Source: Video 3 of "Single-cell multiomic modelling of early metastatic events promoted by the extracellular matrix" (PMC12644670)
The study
The authors grow organoids from patients with metastatic colon cancer in one of two gels, a commercial basement membrane extract (BME, such as Matrigel or Cultrex) or a matrix made from decellularised human colorectal tissue (pdECM). They compare the shape, behaviour, gene expression and chromatin of the organoids in the two gels.

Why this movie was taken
It is the multi-day record of organoids in BME, the conventional culture gel; a companion movie follows organoids in pdECM. Organoids were first grown in BME for 7 days, then subcultured, re-embedded and tracked. No drug treatment is mentioned for this movie. It is a single panel of greyscale transmitted-light (phase) images with no fluorescent marker. The organoids are embedded in a 3D gel, so some are out of focus. The frames carry a day label, from Day 1 to Day 7; there are 7 frames, not all distinct. No scale bar is visible in the frames seen.

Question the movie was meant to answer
How do the size, shape and edges of organoids in BME change, if at all, over a week, and do any cells move away from them?

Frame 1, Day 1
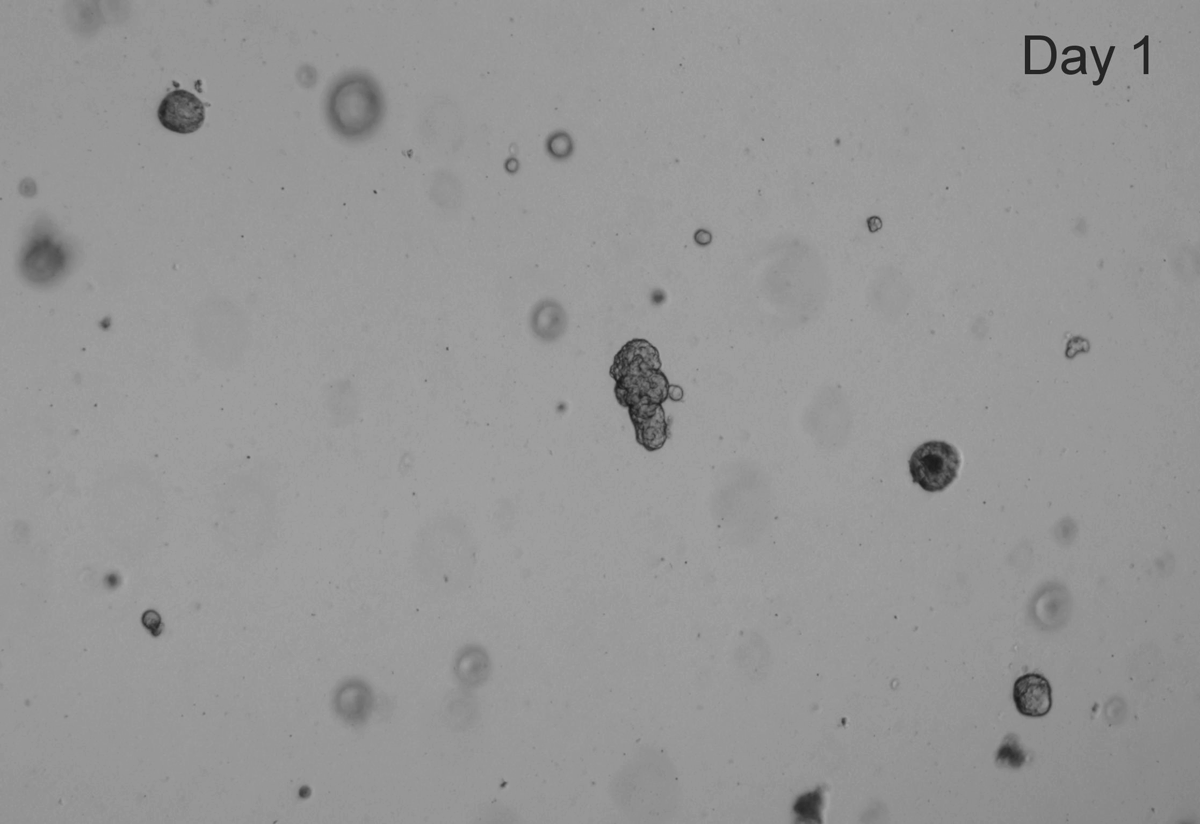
These are colon cancer epithelial cells from a patient with metastatic disease, freshly subcultured into a basement membrane gel. Such gels are rich in laminin and collagen IV, which epithelial cells bind through integrins, while cadherin junctions hold neighbours together. In other colorectal organoids, these contacts usually keep the basal side against the gel and let dividing cells build closed cysts or solid masses. The movie asks whether the organoids grow and keep a closed edge over a week, or whether cells break away into the matrix.

At Day 1 the culture is a sparse mix of survivors of the passage. Several small round bodies are probably single cells or few-cell clusters, and larger compact spheroids are probably fragments that have already rounded up. The central organoid is an elongated, lobed cluster with cell outlines visible across its surface, which suggests several fragments stuck together or one that has not yet rounded up. Its margin is bumpy but sharply bounded, with no spikes or cell strands entering the gel. One small round body touches its flank; a single frame cannot tell whether it is leaving, joining or merely adjacent. Another spheroid has a dark centre, which could be dead cells packed inside or simply thickness.

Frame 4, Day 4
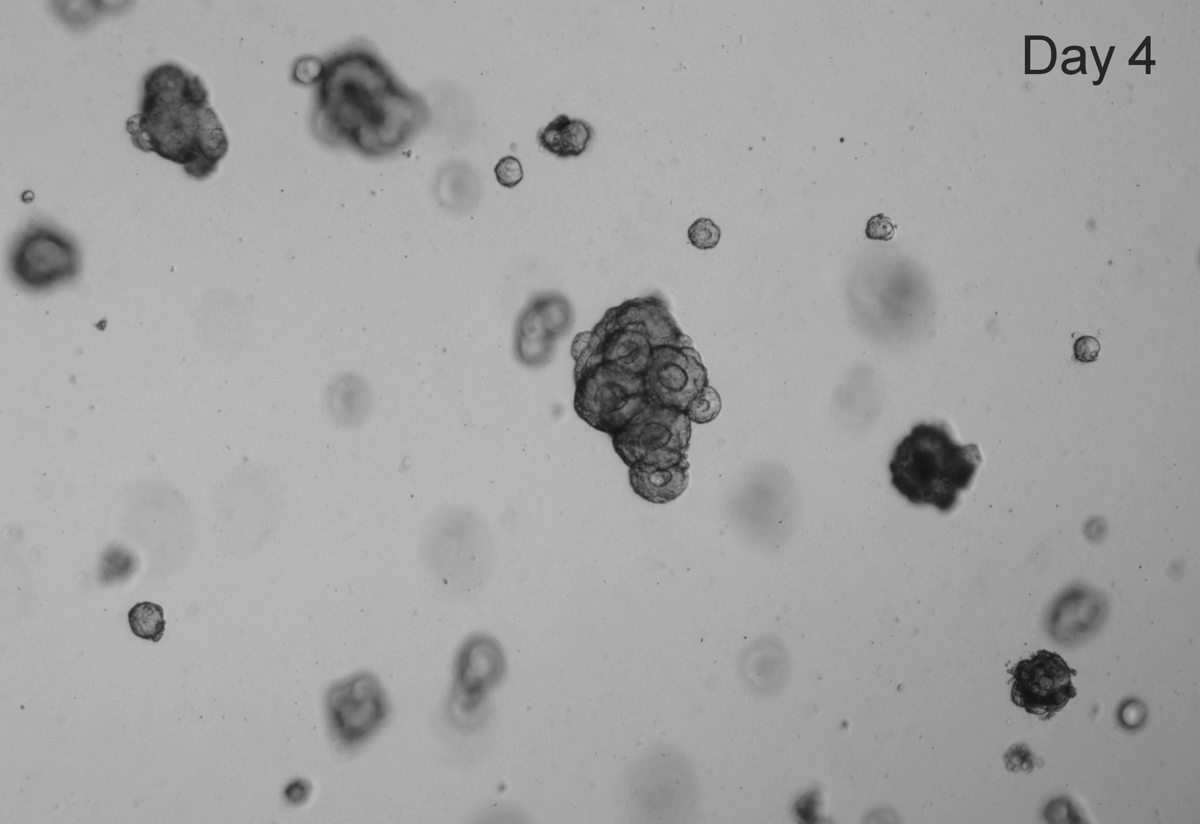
The organoids are growing by division and, in many cases, hollowing into cysts. The central cluster covers about 1.7 times its Day 1 area by Day 2, three times by Day 3 and nearly four times by Day 4, so expansion is already slowing. Its lobes swell into rounded units, and several enclose a ring from Day 2 that is probably the wall of a lumen. In other epithelia, such cavities form when cells turn their apical sides inward and pump ions and water between them. The right-hand lobe's cavity widens daily, while the bottom lobe's stays about the same from Day 3 to 4, so lobes probably inflate independently.

The small body on the flank neither left nor merged. It became a cyst with an inner ring, as did the isolated small body above the cluster, so very few cells can found an organoid here. The growing cluster now overlaps a blurred neighbour at its upper edge; they may be touching or merely at different depths.

The dark-centred spheroid grew to over 2.5 times its area, dense and knobbly, with a pale bud by Day 4. The smooth, pale spheroid at the lower right also turned dark and knobbly by Day 3, with granular specks at its edge, probably shed cells or debris. No strands or migrating cells are visible.

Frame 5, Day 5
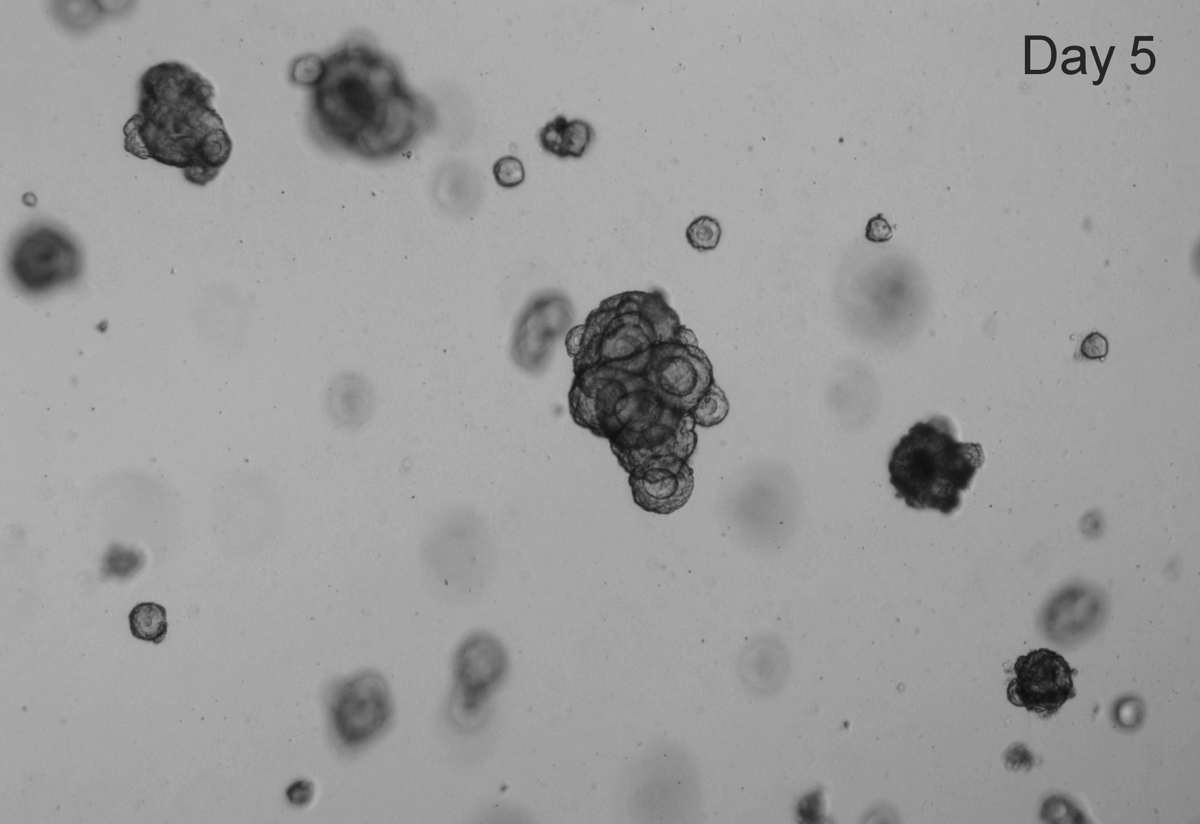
The cysts in the central organoid are now inflating faster than the organoid as a whole is growing. Its outline gained just under a fifth in area over this day, but the right-hand lobe's cavity widened by about 40% and the bottom lobe's by about 60%, roughly doubling and nearly tripling their areas, while those lobes widened only about a tenth. Their walls look thinner, so fluid probably accounts for much of the swelling. In patient-derived intestinal organoids, resting lumen size depends on chloride secretion through CFTR (PMC10572896), which draws in water while tight junctions retain it. Continued division could enlarge the wall too, and a small focus change could exaggerate the thinning.

Growth is uneven. The isolated cyst above the central organoid gained about a fifth in area, keeping pace with it, while another small one further right did not grow measurably. The dense dark organoids gained only 5-10% and have dark bodies without clear cavities, perhaps because they are poorly polarised or filled with dead cells, though each carries at least one paler bud. Lobes still bulge smoothly and no cells visibly leave, which fits an epithelium that holds its junctions and expands as a closed sheet.

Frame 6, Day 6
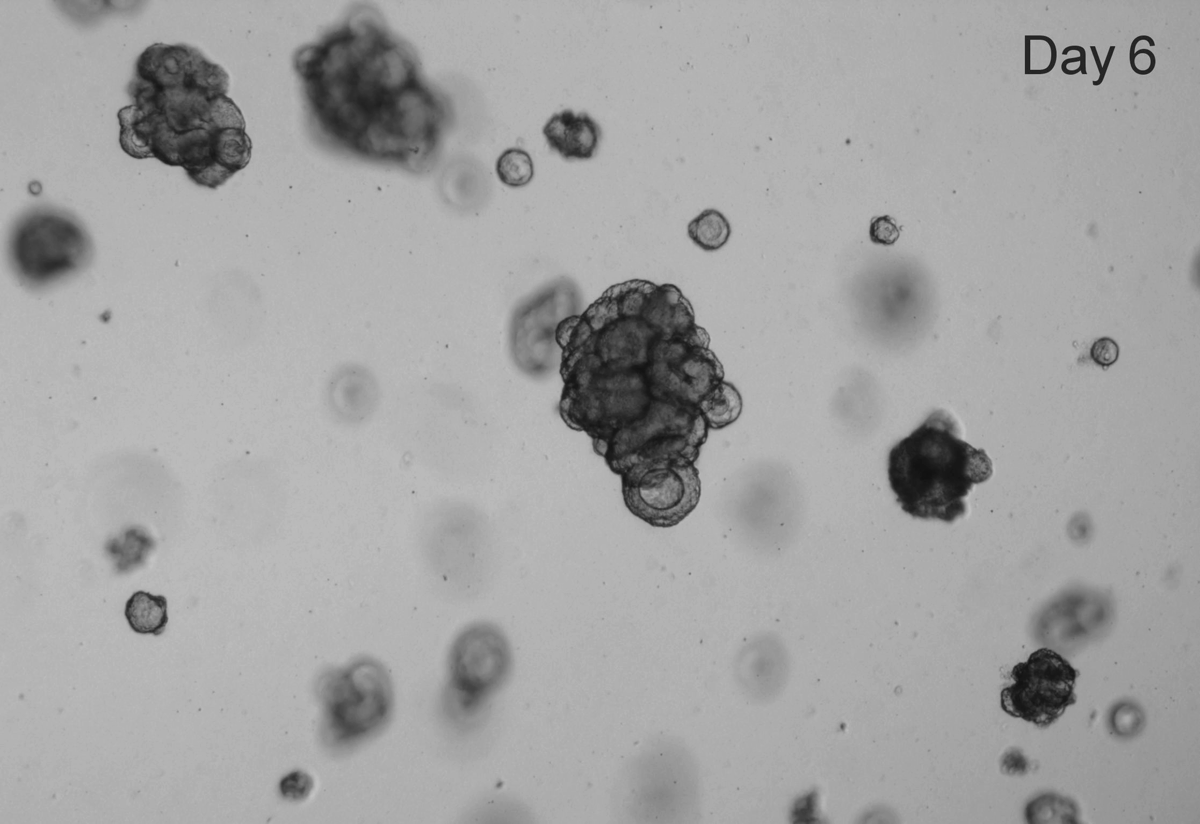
The central organoid is shifting from simple inflation towards a more folded, many-lobed epithelium. Its outline grew by roughly a quarter, and small rounded buds now crowd its upper rim. The single clear cavity in the right-hand lobe has given way to an irregular, partly divided space, and the cavities behind it are hidden by darker, thicker-looking tissue. Division may be crowding and buckling the walls, or cells may be filling the lumens. Leakage and collapse is also possible, since a cyst can deflate within a day. Focus could contribute, but the bottom cyst stays sharp, and its lumen widened by about a third. Day 5's inflation therefore continues only in some lobes.

The small cysts sped up. The flank cyst and the isolated cysts above gained roughly 30-40% in area, slightly more than the central organoid, and others gained about a fifth, so neither small size nor isolation prevents fast growth here. The dense organoid to the right has enlarged the paler rounded buds it already carried, so viable cells probably still proliferate at its surface despite its dark core. Buds remain attached and blunt, with no visible strands or escaping cells: outward growth without detectable invasion.

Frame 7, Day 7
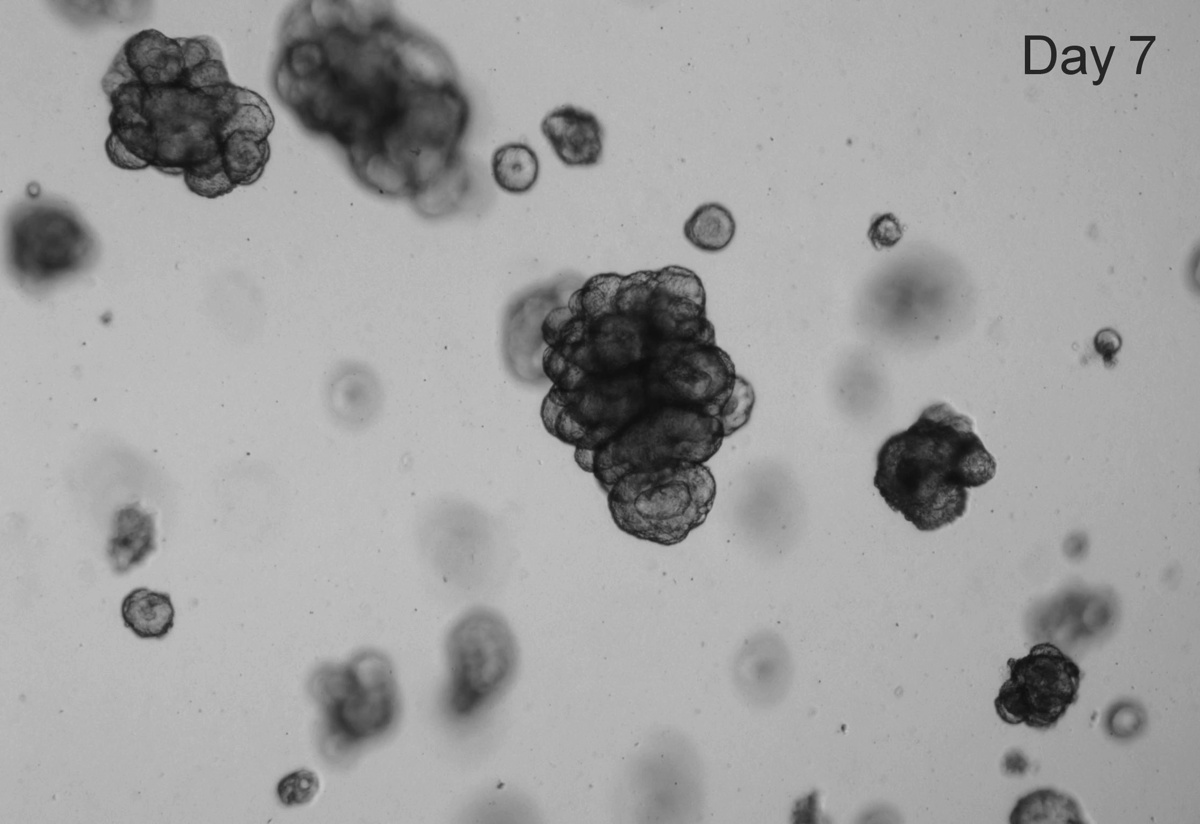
The organoids are growing faster than on the day before, and the buds of the larger ones are enlarging into full lobes. The central organoid's outline expanded by about 35%, and the small buds crowding its upper rim on Day 6 are now broad, pale domes, probably thin-walled or hollow. Proliferation at the surface, with fluid filling new cavities, would produce this.

The bottom cyst has switched behaviour: its outline grew by half or more, but its lumen enlarged far less and turned from a smooth circle into an irregular oval. Wall growth now probably outpaces inflation, though partial leakage or compression by neighbouring lobes could also flatten it. The right-hand lobe again shows a faint ring-like cavity containing dark material, perhaps shed cells, which weakens the idea of lasting collapse.

The upper-left organoid grew by about half and the dense right one by about 30%, both gaining lobes. The isolated small cysts gained roughly 30-60%, several outpacing the central organoid while staying round, so single-lumen cysts can also grow fast. The tiny cyst at the right now holds dark material on one side, continuous with a dark clump outside, possibly extruded or dying cells or debris. Around the organoids in focus, edges remain blunt and closed, with no detectable cell migration.

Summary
Patient-derived colon cancer cells rebuild organoids from passage fragments by dividing, staying joined and, in many lobes, enclosing fluid. In other intestinal organoids and epithelia, integrin contact with the gel and cadherin and tight junctions support this, with ion transport drawing water into lumens; none of these molecules is visible here. On Day 1 the culture held small bodies, rounded spheroids and one elongated cluster. By Day 2 several of the cluster's lobes contained ring-like cavities, and by Day 4 it had grown nearly fourfold in area, fastest up to Day 3. From Day 4 to 5 two cavities widened much faster than their lobes, suggesting fluid-driven inflation. By Day 6 growth became more folded, with small buds along the upper rim, and by Day 7 these were broad domes. The bottom lobe then grew mainly through its wall, its lumen turning irregular. Over the week the central organoid reached roughly eight times its starting area. Dense organoids also produced buds, while several small cysts grew four- to sevenfold and stayed round.

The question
The organoids grow strongly, and the larger ones change from rounded or simply lobed bodies to many-lobed, budded ones (Day 1 against Days 4 and 7). Their edges become more bumpy but stay blunt and closed, without spikes or strands. I see no cell clearly leaving; granular specks beside the lower-right dense organoid and the dark clump beside a tiny right-hand cyst on Day 7 could be shed cells or debris. The movie answers size, shape and edges clearly for organoids in focus. It answers migration only partly, because daily images miss brief excursions and blurred organoids hide their margins. In the companion 24 h record, also in BME, one dark organoid pushed out rounded buds within hours, one ending on a narrow stalk, so short-lived outgrowth is possible in this gel.

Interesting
Founders diverge. Three spheroids of similar size on Day 1 became a pale-budded organoid about ten times larger (upper left) and two dense masses only three to five times larger. Small bodies also split: one grew about sevenfold into a clear round cyst, another fourfold without a clear cavity. This could reflect stem-like state, clonal genetics or damage at passage; across other colorectal cancer organoid lines, cystic architecture goes with an LGR5+ stem programme (PMC9170716). The divergence is clear, its cause unknown. Tracking barcoded single cells, then sequencing each organoid, would test this.

Growth mode switches locally. The bottom lobe's lumen stalled from Day 3 to 4 and inflated through Day 6; by Day 7 the lobe had enlarged while its lumen became irregular. Wall proliferation may have overtaken secretion, or the lumen may have leaked; I am moderately sure of the change. Hourly 3D imaging with EdU, ZO-1 staining and a CFTR inhibitor would separate these.

The tiny right-hand cyst shifted about one body width between Days 3 and 7, leaving behind debris that moved much less. That argues against simple carriage by the gel and suggests the cyst moved as a unit or was pushed. Chicken intestinal organoids can migrate whole through Matrigel, and fuse when they collide (PMC6514079). I have low to moderate confidence in active movement from one case; beads in the gel and a myosin inhibitor would test it.

